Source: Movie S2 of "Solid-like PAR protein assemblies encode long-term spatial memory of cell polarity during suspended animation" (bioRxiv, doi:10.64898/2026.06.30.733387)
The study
One-cell C. elegans embryos (zygotes) are deprived of oxygen, which puts them into a reversible arrest called suspended animation. The authors ask what happens to the PAR cell polarity proteins, whose patterns along the anterior-posterior axis normally depend on energy-consuming reactions, during arrest and after oxygen returns.

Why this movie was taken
It follows one polarity protein at the cell surface as the embryo enters anoxia. The embryo expresses PAR-3::GFP (grey; brighter means more PAR-3). PAR-3 is an anterior PAR protein that, with normal oxygen, forms dynamic membrane-associated clusters. Anoxia is induced by mounting embryos in an oxygen-scavenging buffer (PCA/PCD). Single panel, cortical plane, imaged by TIRF with a 100x objective. The printed clock gives minutes relative to anoxia entry, from 0 to 120 min; the methods give 1 min between frames for anoxia entry. No scale bar or anterior/posterior label is visible in the two frames checked. The exact arrest stage is not stated.

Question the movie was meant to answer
How, if at all, do the appearance, distribution and movement of PAR-3 at the cortex change over time in anoxia?

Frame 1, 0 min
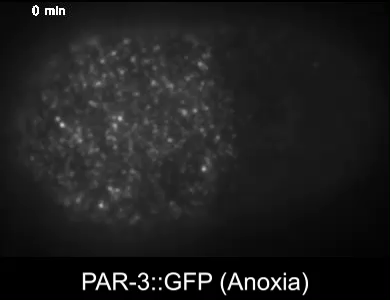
The zygote is already polarized as it enters anoxia: PAR-3 clusters stud the cortex of one half and stop at a fairly sharp boundary near mid-cell, leaving the other half almost empty. Because PAR-3 is an anterior protein, the cluster-rich half is the anterior.

From other work, PAR-3 oligomerizes and binds the membrane, where it helps recruit PAR-6 and the kinase PKC-3. PKC-3 phosphorylates posterior PARs to keep them off the anterior membrane, while PAR-1 phosphorylates PAR-3 and opposes its clustering in the posterior. Actomyosin flow carries clusters anteriorly during polarity establishment, and cell-cycle kinases tune their assembly. Kinases and myosin both consume ATP, so oxygen loss tests which parts of the pattern need continuous energy: cluster size, exchange with the cytoplasm, movement, or the boundary itself.

At this moment PAR-3 forms many small puncta of unequal brightness, some paired or in short chains, over a dimmer haze that is probably smaller oligomers, diffuse protein or out-of-focus cytoplasm. The brighter puncta presumably hold more PAR-3 molecules. The half-length domain fits late establishment or maintenance phase, but the stage cannot be fixed from this image. A single frame also cannot show whether the clusters are still moving or exchanging.

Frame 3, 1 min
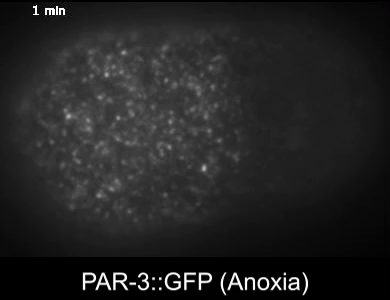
The PAR-3 clusters are still being remodelled one minute into anoxia, so the cortex has not yet frozen. Most puncta cannot be matched to those of a minute ago. The anterior now carries about a fifth more distinct spots, which are rounder and more evenly spread, and the brightest are only modestly dimmer, so this looks like fast turnover and movement with the first signs of dispersal. One bright cluster near the boundary stays in place, so the embryo did not simply shift as a whole.

Residual cortical flow, local actomyosin contractility, and assembly, disassembly or exchange with cytoplasmic PAR-3 could all contribute; one-minute sampling cannot separate them. ATP probably has not yet fallen far enough to stop these processes. The haze rises over the whole cell, posterior included, so a slight change in cortical contact or illumination also affects this comparison.

The anterior domain persists, and the posterior stays nearly empty of puncta. A few faint puncta now sit slightly farther toward the posterior along the boundary, but this shift is too small to call spreading. Polarity is thus retained while individual clusters turn over or move.

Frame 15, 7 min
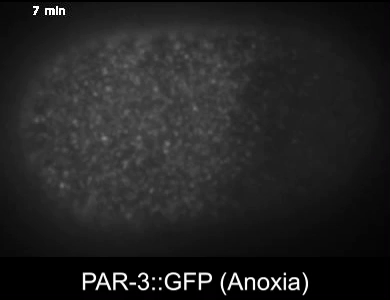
The large PAR-3 clusters are breaking down or dispersing while PAR-3 stays in the anterior. Bright, separated puncta lose about a third of their contrast, mostly between 1 and 5 min, leaving a finer and more even carpet of weak spots that changes little in texture up to 7 min. Mean anterior signal hardly changes, which argues against photobleaching and suggests that PAR-3 moves into smaller oligomers on the membrane. The spots do not broaden, so defocus is an unlikely explanation.

In other work, cortical tension promotes PAR-3 clustering and PLK-1 reduces it after establishment (PMC5583741), and PAR-3 oligomers shrink by about half as zygotes enter maintenance phase (PMC11383301). Fading contractility, or cell-cycle progress before arrest, could thus explain the loss.

The cortex is not yet still. Individual spots are hard to match, but as a population they turn slowly together, about 1 to 2 degrees per minute: one flank moves toward the posterior, the opposite flank toward the anterior, and the anterior end sideways. The cell outline does not turn with them. This is probably a dying actomyosin flow, which in other work also has a myosin-dependent rotational component (PMC4269833), although slow turning of the cell inside its shell is possible. No flow carries the whole domain anteriorly.

The boundary shifts posteriorly on the first flank, by about 4% of the cell's length, and is more ragged, with scattered faint puncta beyond it. Polarity clearly outlasts the large clusters.

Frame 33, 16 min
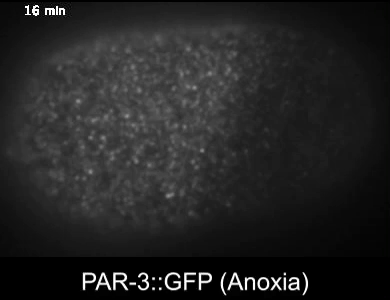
PAR-3 is gathering into distinct puncta again while staying polarized. Recovery is gradual: the fine, hazy carpet starts to regain contrast at about 9 to 10 min, and by 16 min compact spots stand out across the anterior, with overall contrast up by more than a third since 7 min. The dispersal seen earlier was therefore not one-way. Recovery of bright spots cannot come from photobleaching, and the spots do not become narrower, so sharper focus is unlikely to explain it.

One guess is that falling ATP weakens PLK-1 and PAR-1, which limit PAR-3 oligomerization in other work, so small oligomers meet by diffusion and stick. Renewed recruitment from the cytoplasm could also contribute.

Most puncta still cannot be followed across the interval, so the clusters are probably still moving or exchanging, although each minute preserves more of the pattern than the last. The slow collective turning of the cortex fades from about half a degree per minute to less than a tenth, as expected if the force behind it is running down.

The boundary stays near mid-cell but becomes more oblique and graded. The flank that had already moved toward the posterior stays there, with faint puncta beyond it, while the opposite flank retreats toward the anterior by about 5% of the cell's length. The turning explains part of this; local loss of PAR-3 or a change in cortical contact could explain the rest. The far posterior remains nearly empty, so there is no general spread.

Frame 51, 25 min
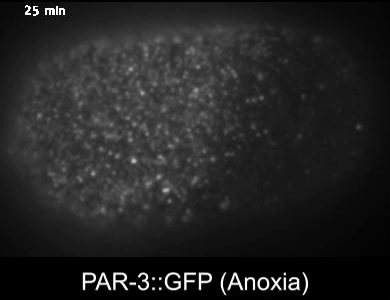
PAR-3 clusters are becoming longer-lived and less mobile, and a few now form in the posterior. Most small spots still change between time points, but several bright anterior puncta hold nearly the same position from about 20 to 25 min, and the one near the boundary persists throughout. Some brighten in place, standing out from the dim carpet, so they are probably growing by capturing smaller oligomers or cytoplasmic PAR-3 faster than they lose it.

Sparse puncta appear beyond the boundary, most clearly from 22 min. One near the posterior pole is faintly visible from about 19 min and brightens without moving, which favours local assembly over cortical flow. Falling ATP may be weakening PAR-1 phosphorylation, which normally blocks PAR-3 clustering there; slow diffusion could supply clusters nearer the boundary.

The far posterior is thus no longer quite empty, but the anterior remains much more densely populated: exclusion is leaking while the overall polarity persists. A slight focus change could sharpen spots, but would not explain their lasting positions.

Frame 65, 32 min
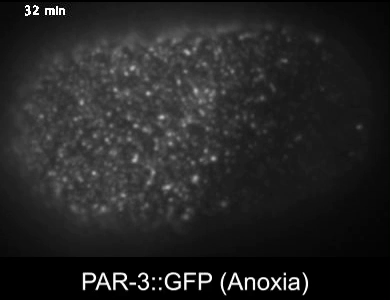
PAR-3 clusters are growing, and the largest are nearly fixed in place. Several bright anterior puncta can be followed from 25 to 32 min with little displacement, while many of the small spots between them still change from minute to minute. Bright clusters gain PAR-3 without becoming fewer, so at this stage capture of small oligomers and cytoplasmic PAR-3 probably matters more than large clusters merging. Large assemblies probably diffuse slowly or are held at the cortex, while smaller oligomers move or exchange.

Some persistent clusters change shape: one round punctum becomes an elongated doublet by about 28 min and stays so, and short chains and a tight group appear near the boundary by 31 to 32 min. Neighbouring clusters may be sticking without rounding up, as expected of solid-like assemblies rather than liquid droplets, although addition of small oligomers at their edges would look similar.

The posterior continues to gain PAR-3: its total signal in puncta roughly doubles. Most of its puncta hold or brighten where they sit, and only a few fade, so the leak noted at 25 min is still growing, although it involves few clusters. The boundary remains oblique, with clusters extending farther along one flank, and no directed flow is evident.

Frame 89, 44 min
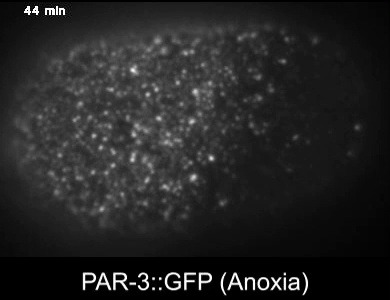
The PAR-3 lattice is settling into place: immobilization now extends from the largest clusters to many smaller ones. The big anterior puncta keep their relative positions from 32 to 44 min, and by about 40 min many of the small spots between them can also be matched from one time point to the next. Random motion and turnover are therefore slowing, probably because oligomers have joined assemblies too large to diffuse quickly, or because an ATP-depleted, less contractile actin cortex hinders them.

Growth continues locally. One persistent anterior cluster brightens, and tight groups of spots appear mid-anterior from about 36 to 38 min and remain without fusing into round drops, which supports sticky, solid-like assembly.

In the posterior, several dim puncta brighten where they sit, including two near the pole and one midway to the boundary, so local capture outweighs loss there, as would fit weakened PAR-1 activity. These remain few, and the oblique boundary does not advance. Polarity may now persist partly because PAR-3 is too immobile to mix.

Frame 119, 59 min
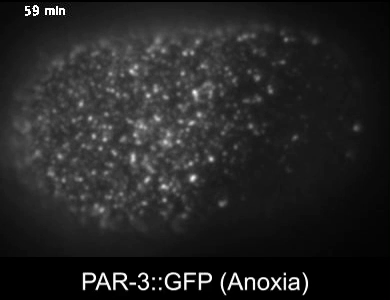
The PAR-3 cortex is now close to arrested: most large and many small anterior clusters keep their relative positions from 44 to 59 min. Clusters are still gaining PAR-3, with signal in anterior puncta up by about a fifth, although individual fates differ. One cluster low in the anterior domain, beside the persistent bright one near the boundary, brightens in place, while a bright cluster on the opposite flank dims. Slow capture and loss of PAR-3 therefore probably continue, although small focus changes could contribute.

Tight groups are still rearranging. Near the boundary, a patch of spots resolves into an open, ring-like arrangement by about 48 min and stays open, and a mid-anterior group links into a hooked chain at about the same time. This fits sticky assemblies that join without rounding up; gathering around an underlying membrane or cortical structure is another guess.

The posterior leak is slowing. No bright new puncta appear in the far posterior, but several already there or just beyond the boundary still brighten modestly, including the one midway, while a few dim ones weaken. The oblique boundary does not advance. Weakened exclusion alone evidently does not fill the posterior, perhaps because little mobile PAR-3 remains to supply it.

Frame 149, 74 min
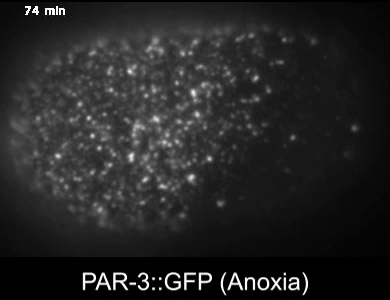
The PAR-3 cortex remains nearly arrested, and net growth of its clusters is levelling off, but linked groups still make slow local rearrangements. Most large anterior puncta, and many small ones, keep their relative positions from 59 to 74 min. The hooked mid-anterior chain, hazy at 59 min, is distinct again within a few minutes and keeps its form, while the neighbouring patch separates into distinct spots. Persistent, irregular chains again favour sticky assemblies over liquid droplets.

The open ring near the boundary did not prove stable: from about 65 min its link to the brightest punctum weakens, and by 74 min that punctum sits beside a broken arc, so such links can still shift or lose PAR-3. Farther anterior, a rounded, PAR-3-poor patch is bordered by spots. Local depletion as oligomers join neighbouring clusters could produce it, as could something beneath the membrane or a slight loss of cortical contact.

The posterior as a whole gains little more PAR-3, but the punctum midway to the boundary brightens by about a third where it sits, so local capture there has not ended; the punctum near the pole changes little. The oblique boundary holds. Polarity thus appears to be preserved by immobility, with little sign of active transport or renewed spreading.

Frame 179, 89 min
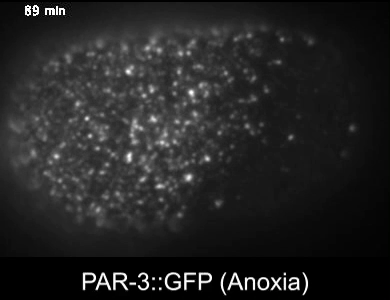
The PAR-3 cortex is now almost completely arrested: from 74 to 89 min the large anterior puncta and most of the small ones between them keep the same neighbours, and the clusters no longer gain PAR-3 overall. The small shift of anterior and posterior puncta together is embryo or stage drift rather than cortical flow, which should rearrange clusters relative to one another.

Even irregular assemblies now nearly hold their form. The hooked mid-anterior chain, the elongated doublet and the bright punctum beside its broken arc all persist without rounding up, although the chain and the arc still change slightly in outline, so a few links may still flex or gain and lose PAR-3. PAR-3 is probably locked into large assemblies, with few mobile oligomers left and perhaps little cortical contractility to move them. A few boundary puncta dim modestly, which could reflect slow loss, bleaching or focus.

The oblique boundary and the sparse posterior puncta stay put, with no clear new recruitment. Polarity therefore outlasts nearly all visible PAR-3 movement, though stable positions cannot rule out molecular exchange within clusters.

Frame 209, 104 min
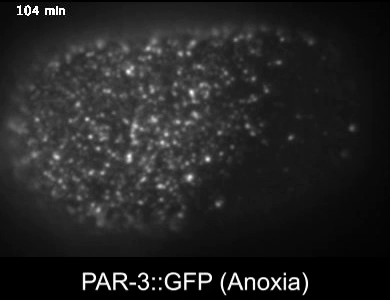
The PAR-3 cortex stays locked in place, with only small changes inside linked clusters. Large anterior puncta and most smaller ones keep the same neighbours from 89 to 104 min, and the elongated doublet still has not rounded up, so these assemblies continue to behave more like solids than droplets.

The bright punctum near the boundary keeps its position, while the broken arc beside it becomes a clearer, nearly closed ring between about 91 and 96 min. The mid-anterior chain persists but looks thinner by 104 min, with a faint curved extension. Probably a few links still flex or gain and lose PAR-3, although small focus changes could reveal or hide such fine features.

The oblique boundary and the main posterior puncta hold, without clear new recruitment. Anterior polarity thus persists after more than 100 min, probably because PAR-3 is too immobile to mix, rather than because the boundary is being actively rebuilt.

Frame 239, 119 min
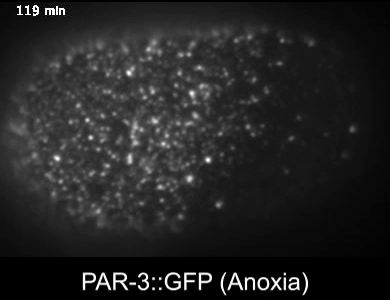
The PAR-3 cortex remains arrested for the rest of the interval. Nearly every anterior cluster, large or small, keeps the same neighbours from 104 to 119 min, and the slight common shift of anterior and posterior puncta is again drift. The hooked chain with its faint extension, the elongated doublet and the ring-like group near the boundary all persist without rounding up, so the assemblies still behave like solids. The ring's links vary in clarity no more than focus could explain.

The posterior punctum midway to the boundary dims in place, while a fainter neighbour becomes slightly more distinct. Slow local loss and capture of PAR-3 may therefore continue, although focus or bleaching could contribute. The punctum near the pole holds, and the oblique boundary does not advance.

Anterior polarity thus survives about two hours of anoxia, probably preserved by PAR-3 immobility. Whether this lock is reversible cannot be judged here, because oxygen has not been restored.

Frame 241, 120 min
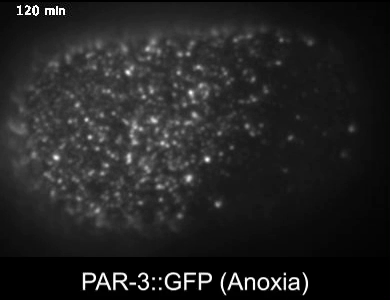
The PAR-3 cortex does not visibly change in this last minute: nearly every anterior cluster, down to small spots, can be matched across it, whereas most puncta could not be matched across the first minute of anoxia. The same one-minute step therefore shows directly how far PAR-3 movement and remodelling have slowed.

Anterior and posterior puncta share a tiny common shift, which is drift. The hooked chain, the elongated doublet and the ring near the boundary keep their forms, with differences in clarity no larger than focus flicker. The oblique boundary and the sparse posterior puncta also hold.

Anterior PAR-3 polarity thus ends the two hours as a coarse, nearly immobile pattern. It is probably kept by large assemblies that scarcely diffuse in an ATP-depleted cortex, but molecular exchange within fixed clusters would need photobleaching recovery to test.

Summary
PAR-3 marks the anterior cortex by oligomerizing into membrane-bound clusters. In other work, myosin-driven flow and ATP-dependent kinases shape these clusters and keep them out of the posterior. Here the zygote enters anoxia already polarized, with bright anterior clusters and a nearly empty posterior (0 min). The clusters first lose contrast, leaving a fine, changing carpet (lowest at about 5 to 7 min), while the cortex turns slowly as a whole and then stops (by about 15 to 20 min); the boundary becomes oblique and more graded. Compact puncta return gradually from about 9 to 10 min. They keep brightening until about 60 to 70 min without becoming fewer, and become trackable, the largest first (from about 20 min) and then smaller ones. A few puncta also appear and grow in the posterior. Linked groups still rearrange among fixed neighbours to about 74 min. From about 89 to 120 min almost every cluster keeps its place, and polarity persists. Probably ATP loss removes flow and cluster turnover, so PAR-3 gathers into large assemblies too immobile to mix. This lock cannot explain the first 20 min, when spots were still mobile yet the domain held, so exclusion or self-reinforcing PAR-3 recruitment probably bridged that period. ATP and kinase activity were not measured here.

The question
The movie answers clearly for appearance and movement, and partly for distribution. PAR-3 changes from dynamic clusters to a fine carpet (by 5 to 7 min), then to bright, long-lived puncta (44 min, growing to about 60 to 70 min). Movement slows progressively: most puncta cannot be matched between 0 and 1 min, whereas nearly all can between 89 and 120 min, apart from drift. PAR-3 stays anteriorly enriched, but its edge moves toward the posterior on one flank (by 7 min) and retreats on the other (by 16 min), and a few posterior puncta appear (by 44 min). The slow turning of the cortex accounts for part of this oblique boundary; changed cortical contact or local loss may add to it. One embryo without a normoxic control cannot establish cause, molecular exchange or reversibility.

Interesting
1. Clusters disperse before they grow (1 to 16 min). Contractility may fail before the activities that limit oligomerization, or the cell cycle may advance before arrest; in normoxia, PAR-3 oligomers also shrink by about half on entering maintenance phase (PMC11383301). Confidence is fairly high for the sequence: spot width does not change as defocus would predict, and another anoxic wild-type embryo from this study also loses and regains contrast, more slowly. It is low for the cause. Test: image PAR-3 with myosin and an ATP sensor every few seconds in stage-matched embryos, with PLK-1 inhibited.

2. Posterior puncta grow in place from about 19 min and reach a plateau at about 52 to 59 min, although the one midway keeps brightening to about 89 min. PAR-1 exclusion may weaken, with spreading then limited by the supply of mobile PAR-3. In a companion movie of one cdc-42(RNAi) embryo, PAR-3 puncta spread through the posterior within about 15 min of anoxia, so keeping PAR-3 anterior before it locks appears to need CDC-42-dependent activity. Confidence is high for the puncta, low for the cause. Test: track single molecules, measure cytoplasmic PAR-3, and compare PAR-1-resistant PAR-3 and PKC-3 inhibition.

3. Chains, doublets and a ring near the boundary persist without rounding up (most clearly from 89 to 120 min). This suggests solid-like assemblies, or binding around an underlying structure. Confidence is moderate for the solid-like behaviour and low for a scaffold. Test: photobleach single clusters, use oligomerization mutants, and co-image membrane and actin; restoring oxygen would show whether the clusters dissolve.

